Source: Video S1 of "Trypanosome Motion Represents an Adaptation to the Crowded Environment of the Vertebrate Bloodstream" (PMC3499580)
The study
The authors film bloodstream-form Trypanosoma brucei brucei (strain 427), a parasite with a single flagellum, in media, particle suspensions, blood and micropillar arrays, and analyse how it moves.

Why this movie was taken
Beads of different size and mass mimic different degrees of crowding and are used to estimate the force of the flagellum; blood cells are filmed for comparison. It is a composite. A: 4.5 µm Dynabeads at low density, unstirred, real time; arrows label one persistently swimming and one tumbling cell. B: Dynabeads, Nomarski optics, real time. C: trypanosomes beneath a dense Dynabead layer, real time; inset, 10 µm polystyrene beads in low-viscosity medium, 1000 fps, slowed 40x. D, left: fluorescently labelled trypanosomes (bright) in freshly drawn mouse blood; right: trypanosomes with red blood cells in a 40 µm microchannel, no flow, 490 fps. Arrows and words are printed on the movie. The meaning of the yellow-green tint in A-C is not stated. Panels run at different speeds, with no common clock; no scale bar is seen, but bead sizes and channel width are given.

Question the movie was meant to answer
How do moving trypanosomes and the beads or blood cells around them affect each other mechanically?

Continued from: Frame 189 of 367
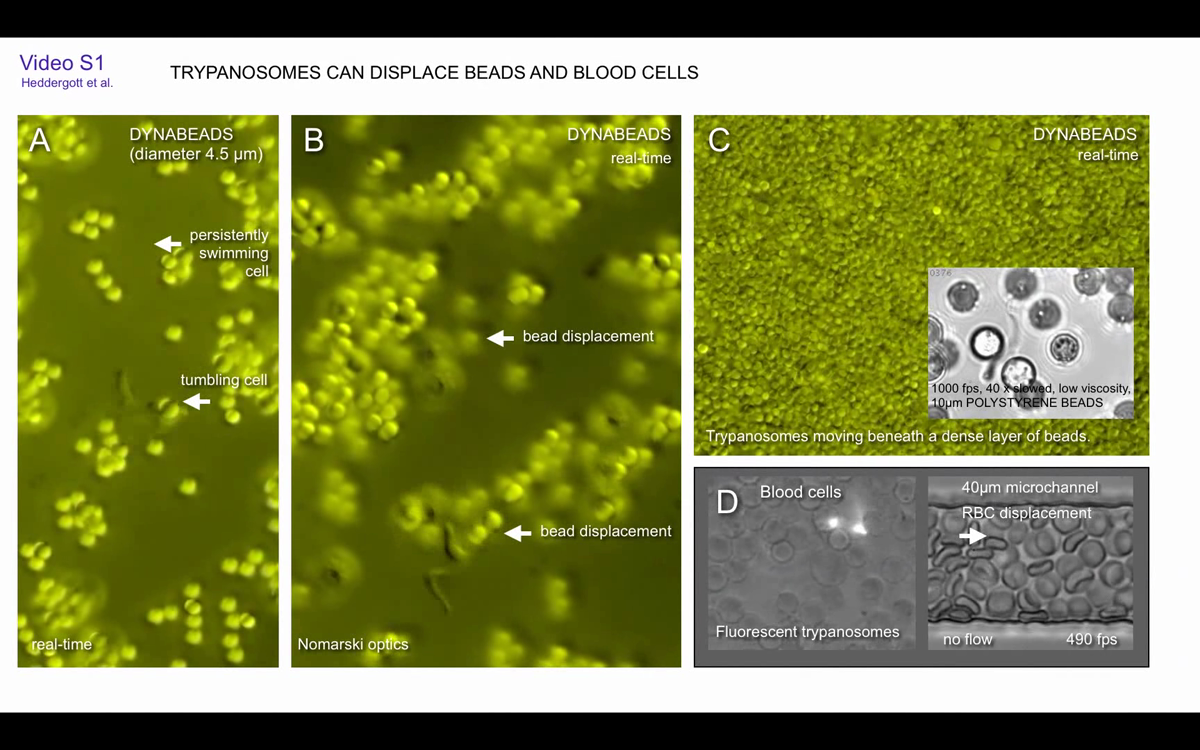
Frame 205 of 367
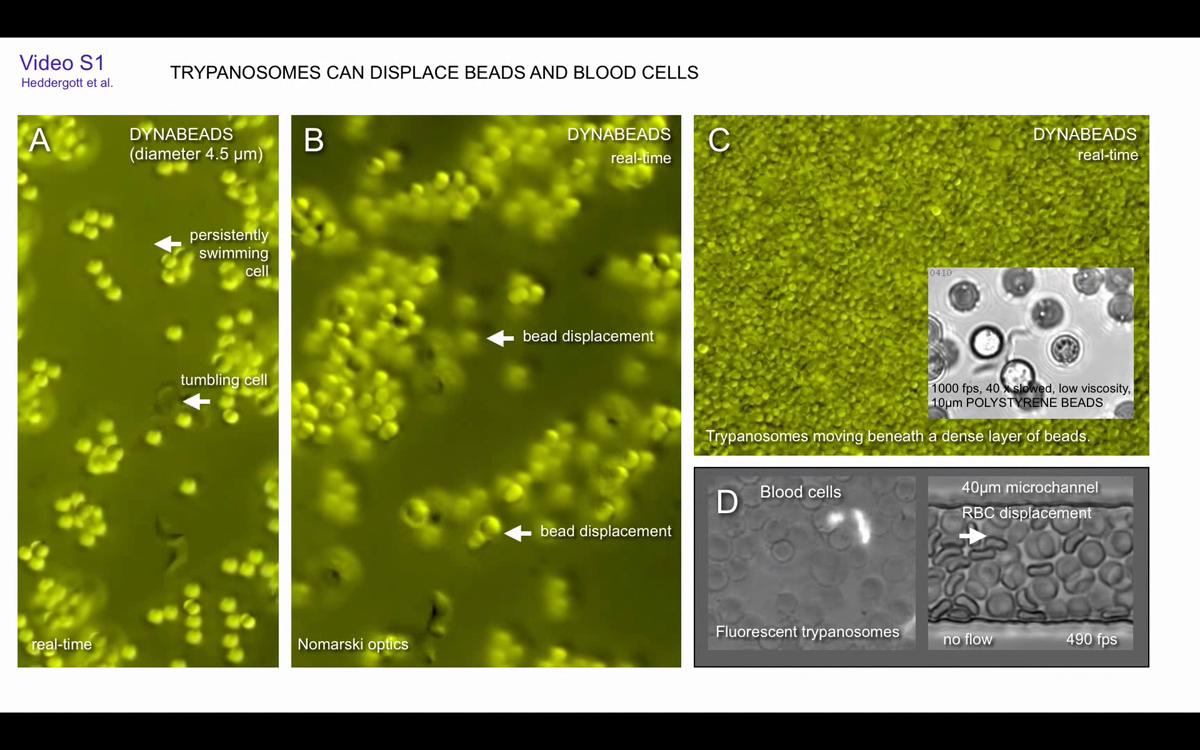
Sustained beating carries both swimmers clear of the obstacles they met, and the beads they disturbed stay where they were left. With negligible inertia, a bead should stop as soon as the push ends. The Nomarski trypanosome leaves the small cluster and keeps going, alternating compact, hooked and wavy shapes as it bends and probably rolls. Behind it the beads neither follow nor spring back to their old arrangement, though slight focus changes continue.

Among the sparse beads, the replayed swimmer slips past the tumbler and travels on down the lane past unmoved clusters. The bead beside the tumbler shifts by about its own diameter, toward its former partner, then stays close by while the tumbler keeps flexing. Either cell could have pushed it, since both were near.

The blood parasite opens from two spots into a V, then a bright bent body, with little travel; the red cell it pushed stays displaced beside it. A second labelled cell briefly shows at the field's edge. In the inset, the thin process swings up beside beads that barely move. Microchannel red cells rearrange modestly, and the dense layer is stirred in scattered patches.

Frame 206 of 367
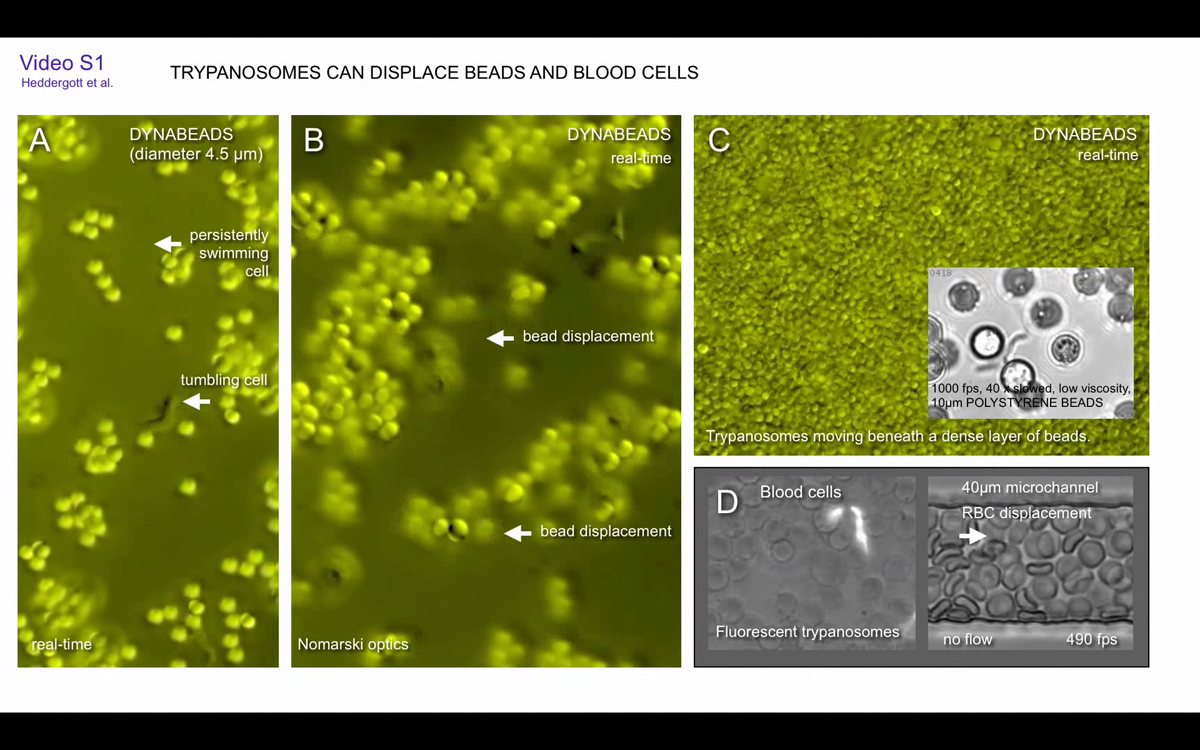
The Nomarski beads' sudden return is almost certainly a restart of the clip, not a response of the parasites. In one step the lower-arrow cluster goes from its dispersed row to a close pair flanked by blurred beads. Blurred beads at the upper arrow also change places, and the trypanosome leaving below is replaced by a bent one in open fluid near the top. Beads in viscous fluid have nothing to spring them back, and no flagellum could rearrange both sites at once. What follows there may repeat the earlier passage rather than add a second example.

Among the sparse beads, the tumbler changes from a faint, tilted form to a sharp, wavy one near its arrow. A lone bead beside it shifts slightly, probably through local pushing. The swimmer below is no longer where it was, and I cannot trace it.

The blood parasite straightens its bright arm with little travel, while neighbouring red cells hold position. Microchannel red cells shift modestly; inset beads and the dense layer show no clear displacement.

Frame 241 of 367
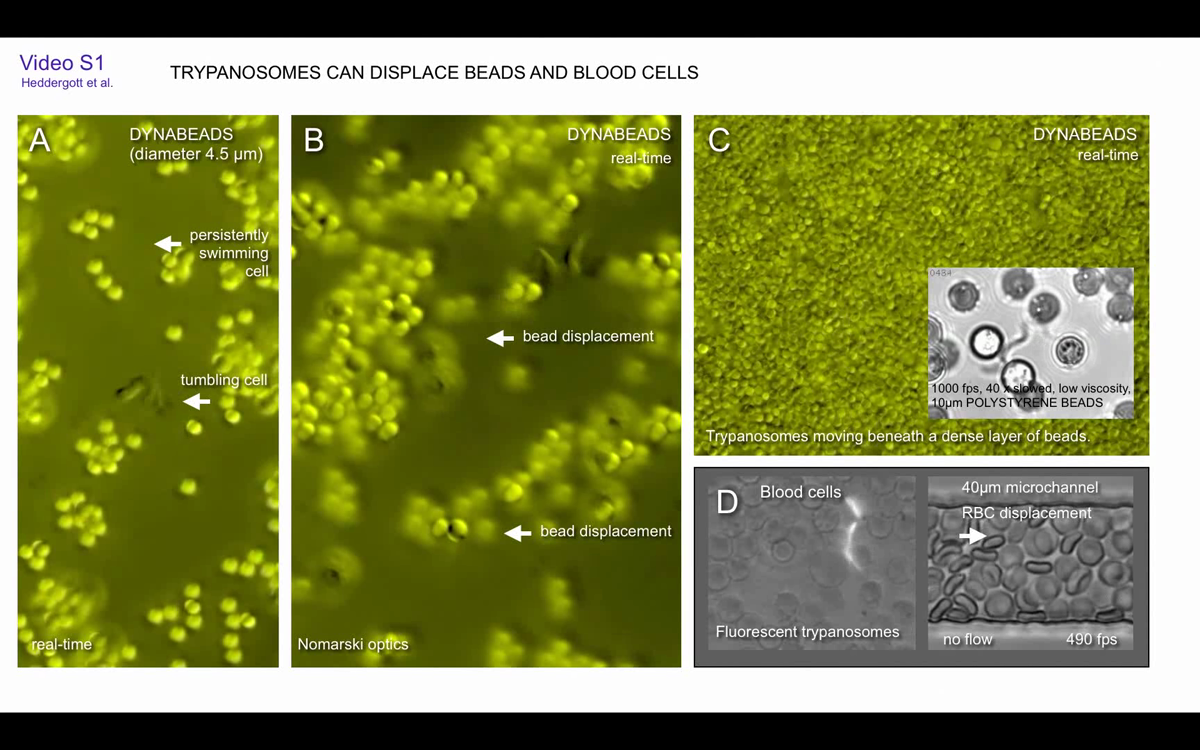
A flagellum working between obstacles now parts two 10 µm beads. In the inset, the thin process reaches past the bright beads and sweeps through the gap between the upper and the right-hand bead. During about 66 counts their centres move apart by a little over a quarter of a bead diameter (roughly 3 µm), while beads away from the parasite stay put. The timing and place point to the flagellum as the cause.

In blood, the labelled parasite contracts its V, then unfolds through a zigzag into an extended wave. As its body slips down between a large red cell and a smaller one, the smaller cell is pushed aside by about a third of its diameter; the large one holds.

The tumbler shortens, fades, hooks, stretches and loops near its start, and the loose beads beside it settle at the adjacent cluster's edge and just below the arrow. This repeats frames 87-122. Failing to progress does not mean failing to exert force.

The Nomarski trypanosome bends in open fluid toward the upper small cluster; as in the first run, a bead at the upper clump's end goes out of focus. Microchannel red cells rearrange locally, and patches of the dense layer are stirred.

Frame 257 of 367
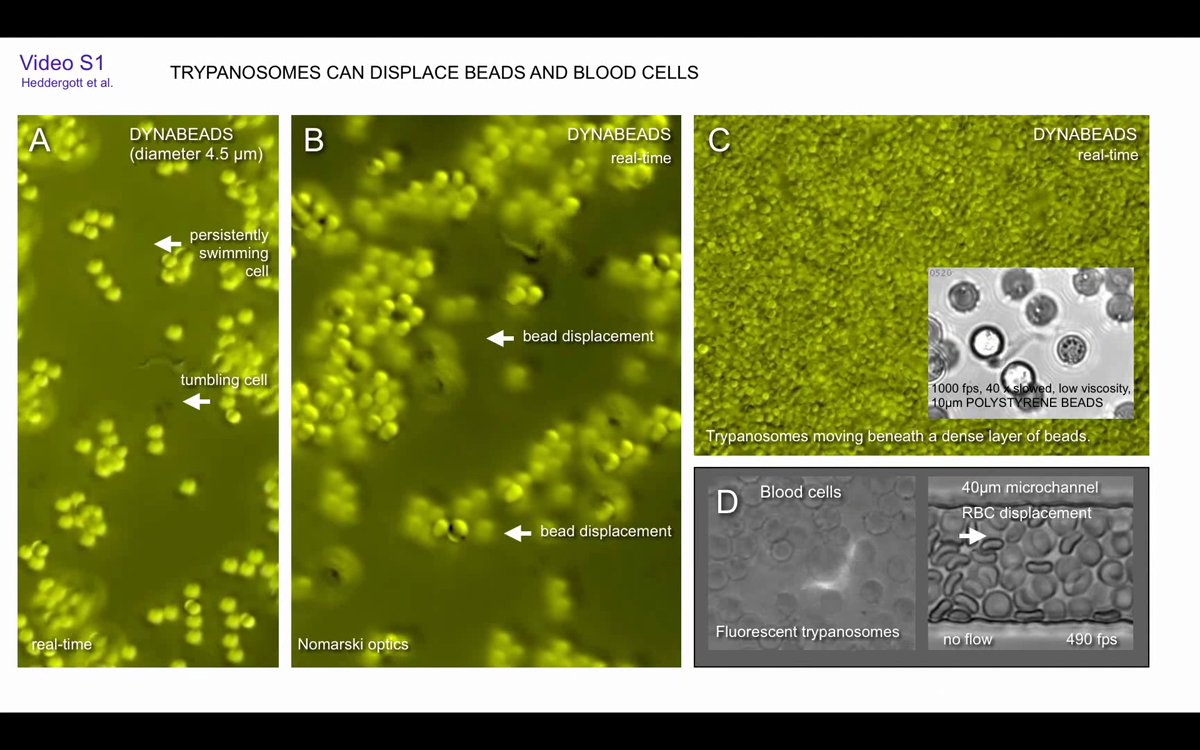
Flagellar beating now carries the labelled parasite around a large red cell. The body contracts from an extended wave into a shorter, partly defocused form, then advances along the cell's edge and opens into an L shape, with its leading part turned into the next gap. The large cell holds position, so there the flexible body yields and the obstacle probably helps redirect its path. The smaller red cell on the other side stays displaced by a third to half of its diameter while the body lies beside it, so neighbours are pushed unequally.

The Nomarski trypanosome flattens, tilts, compacts and re-bends above the upper small cluster, whose beads change only slightly, as in the first run.

Among the sparse beads, a pair appears beside the tumbler's adjacent cluster while distant beads also change place in the same step, at frame 248. This is a restart, like the one 119 frames earlier, so the second swimmer was a replay.

Over roughly 35 counts, the inset's process fades from view; the upper and right-hand beads stay at their new, wider spacing. Several microchannel red cells reorient. Only a few small patches of the dense layer are rearranged.

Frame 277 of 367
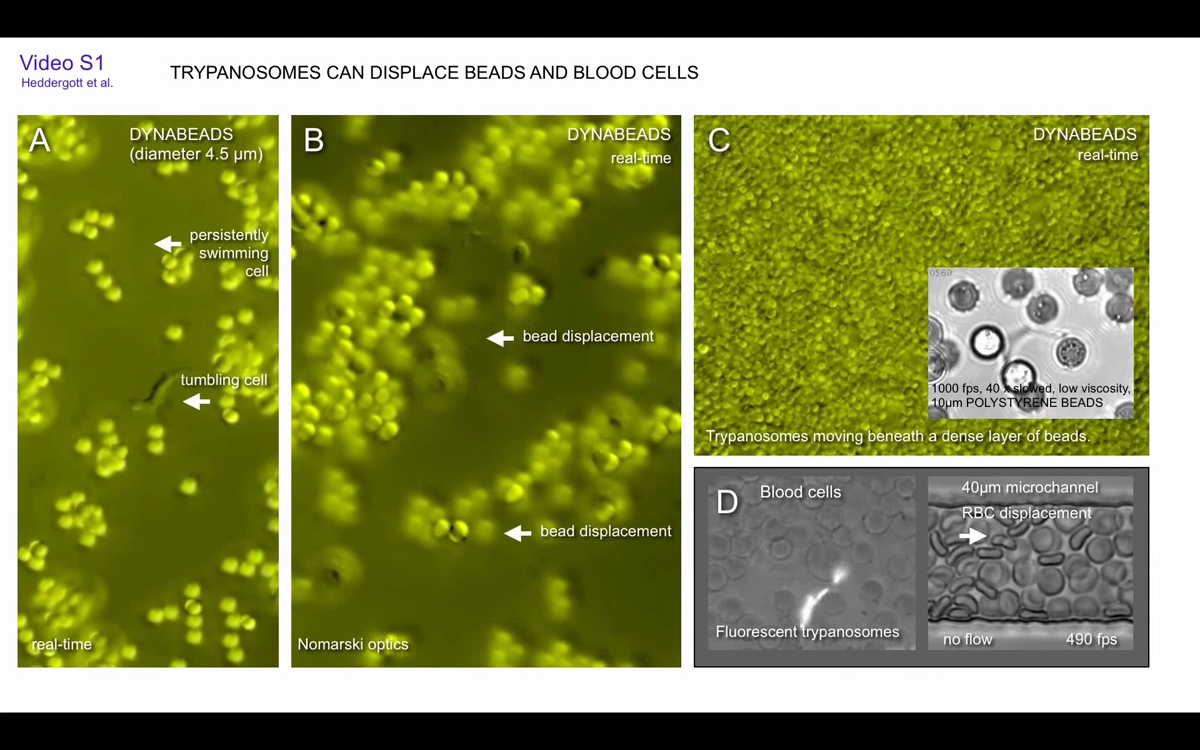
Flagellar waves turn the labelled parasite's reorientation in blood into forward travel. Its L-shaped body first blurs, probably as it rolls or tilts, then sharpens into a stretched S and slides along the arm that had turned into the gap. The trailing end finally narrows to a defocused spot. As it clears, the smaller red cell it had pushed edges partly back, while the large cell still holds. The flexible body fits the available path and shifts only its lightest-held neighbour.

The tumbler sharpens from a faint trace into a wavy body near its arrow without moving neighbouring beads. The Nomarski parasite compacts, stretches, then shows two separate dark parts, probably because its middle leaves focus; the small cluster just below it stays put.

In the inset, over 40 counts, a dark segment appears between the two bright beads and a thin curved process extends beyond them. This is probably one parasite passing between 10 µm beads that barely move meanwhile.

The microchannel red cells change arrangement in one step at frame 260 and return to their arrangement at frame 6, so that clip restarts and later turning repeats earlier turning. The dense layer is stirred in separate patches.

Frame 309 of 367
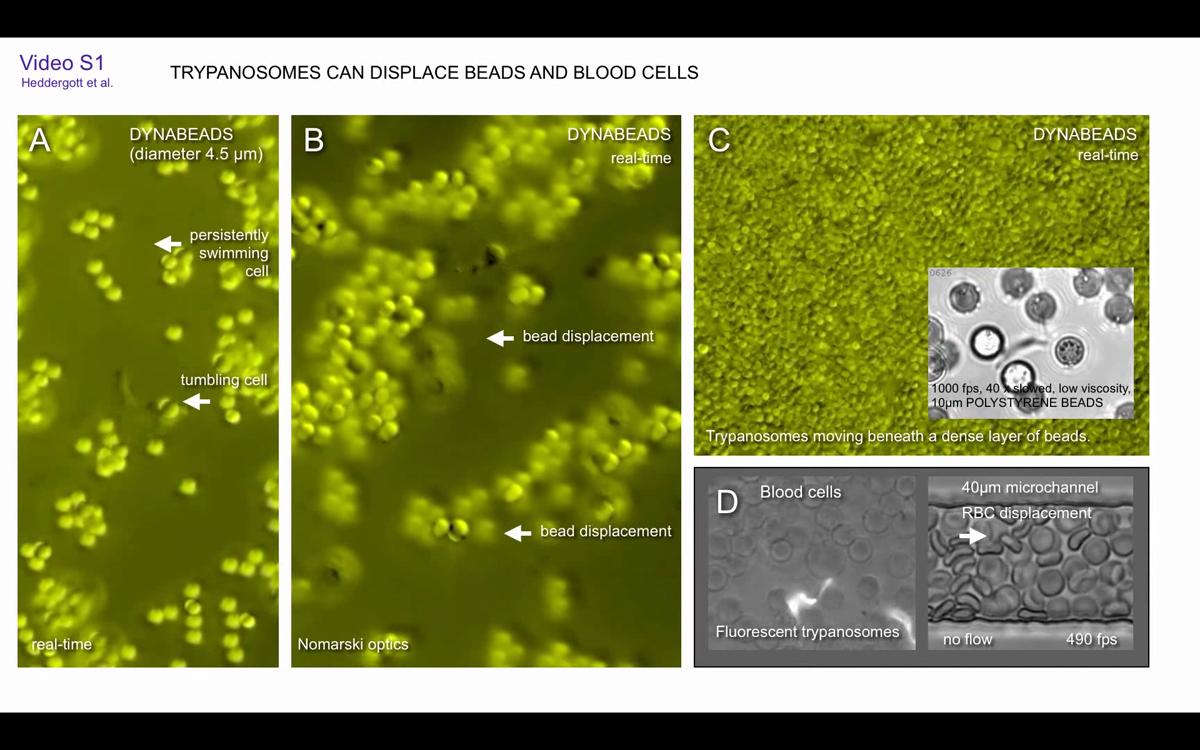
Flagellar waves now carry a parasite out from between the inset's bright beads. Over 66 counts, its thin curved process gives way to a longer, darker stretch, probably the body, reaching into the space between three 10 µm beads. Its end swings toward one bead, then another, yet over this stretch these beads shift only by a small fraction of their diameter. The thin, flexible cell probably bends through the gap already opened without much further pushing.

In blood, the labelled trypanosome shortens into a partly defocused hook, then re-extends as a zigzag with little net travel. A second labelled parasite writhes in from the field's edge; red cells near both largely hold position.

Among the sparse beads, a swimmer again travels down the lane to the tumbler, and one of the paired beads again ends beside that cell. This matches the earlier sequence and is a replay. The Nomarski parasite compacts and re-bends above its unmoved cluster, also a replay. Microchannel red cells repeat their earlier modest turning. Beads of the dense layer are rearranged in scattered patches, about a seventh of the exposed layer, while most hold still.

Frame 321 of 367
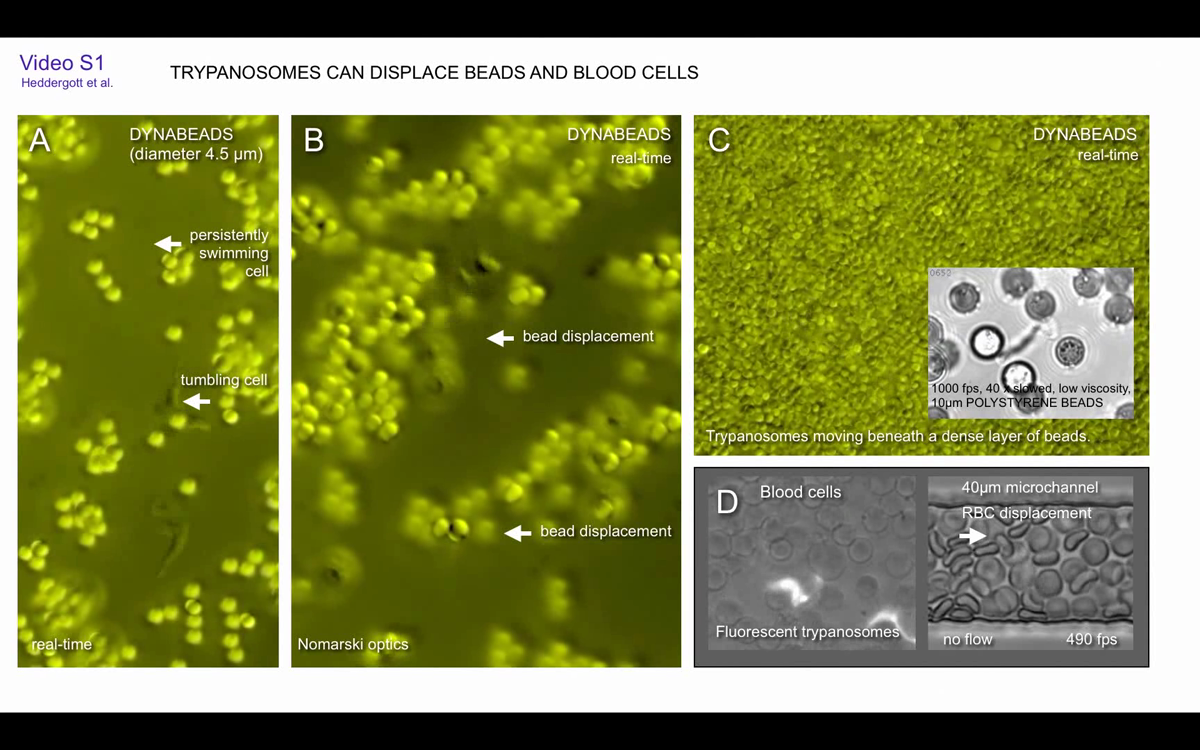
Part of a flagellar beat swings the inset parasite's body from one 10 µm bead toward another and begins to open the gap again. Over 26 counts (26 ms if milliseconds, about half a beat at the rate reported elsewhere), its dark outer stretch tilts from nearly level to a steep diagonal whose end reaches the upper bead. That bead and the right-hand one part by a little under 1 µm, while the bright bead behind stays put, which fits a push from the tip.

In blood, the labelled parasite's raised arm blurs and disappears as the body folds into a compact hook, probably by bending out of focus. The second parasite curls from a straight streak into an arch at the field's edge. Neither travels far, and nearby red cells hold position.

The sparse-bead swimmer passes the tumbler and continues down the lane; the bead left beside the tumbler moves away, again matching the earlier sequence. The Nomarski parasite re-bends above its unmoved small cluster while the blurred beads near the upper arrow start to shift, as they did in the first run. Microchannel red cells repeat earlier turning, and small patches of the dense layer are stirred.

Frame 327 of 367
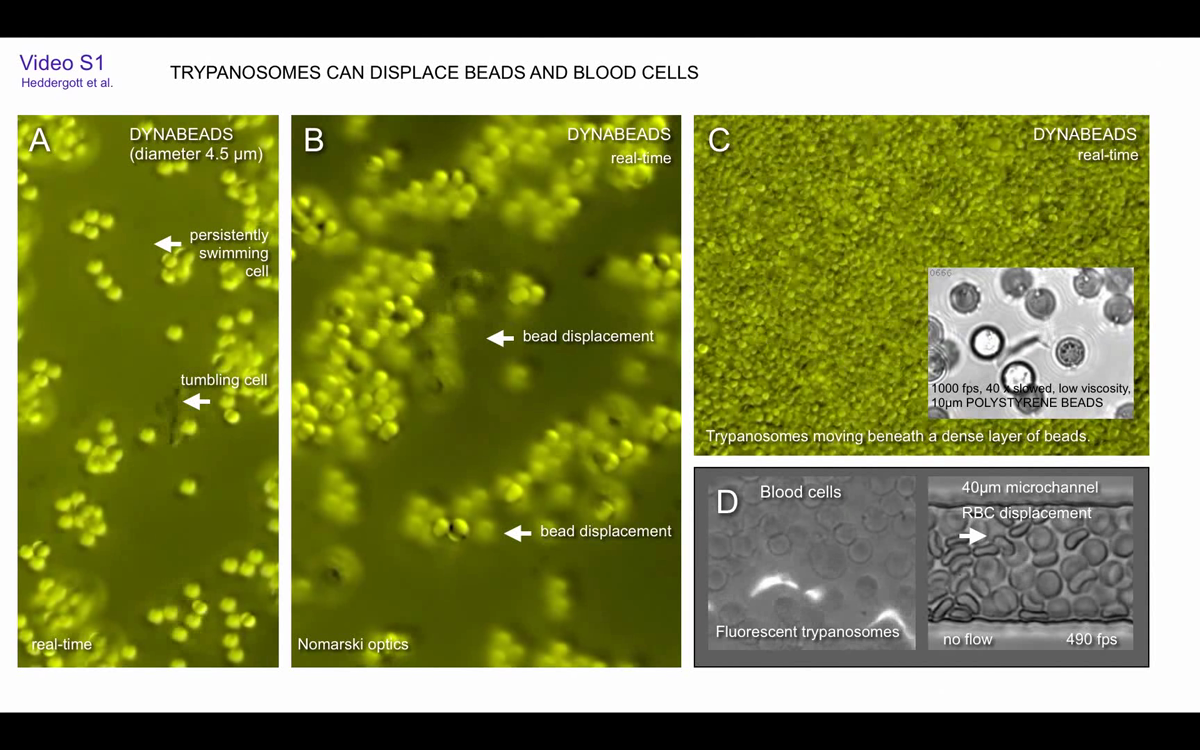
The inset parasite's flagellar wave reverses its swing, yet the gap keeps opening. Over about 14 counts (14 ms if milliseconds, a fraction of a beat at the rate reported elsewhere), its dark stretch tips from the steep diagonal back toward the right-hand bead. The upper bead meanwhile moves away, and the two beads part by nearly another 1 µm. A fine, faint line still runs from the dark stretch to the upper bead, so the parasite's thin end may be pushing there while the body swings the other way.

In blood, the labelled parasite unfolds from its compact hook into an arch with a defocused kink and a bright far end, while the second one flattens and arches again at the field's edge. Neighbouring red cells hold position.

The replayed swimmer among the sparse beads is lost from view. Beside the tumbler, now a dark upright form, the two loose beads move farther apart, probably through local pushing. The Nomarski parasite straightens, then fades out of focus above its unmoved cluster as the blurred beads at the arrow loosen. The dense layer jumps everywhere at the last frame, a restart of its clip. Microchannel red cells show no clear displacement.

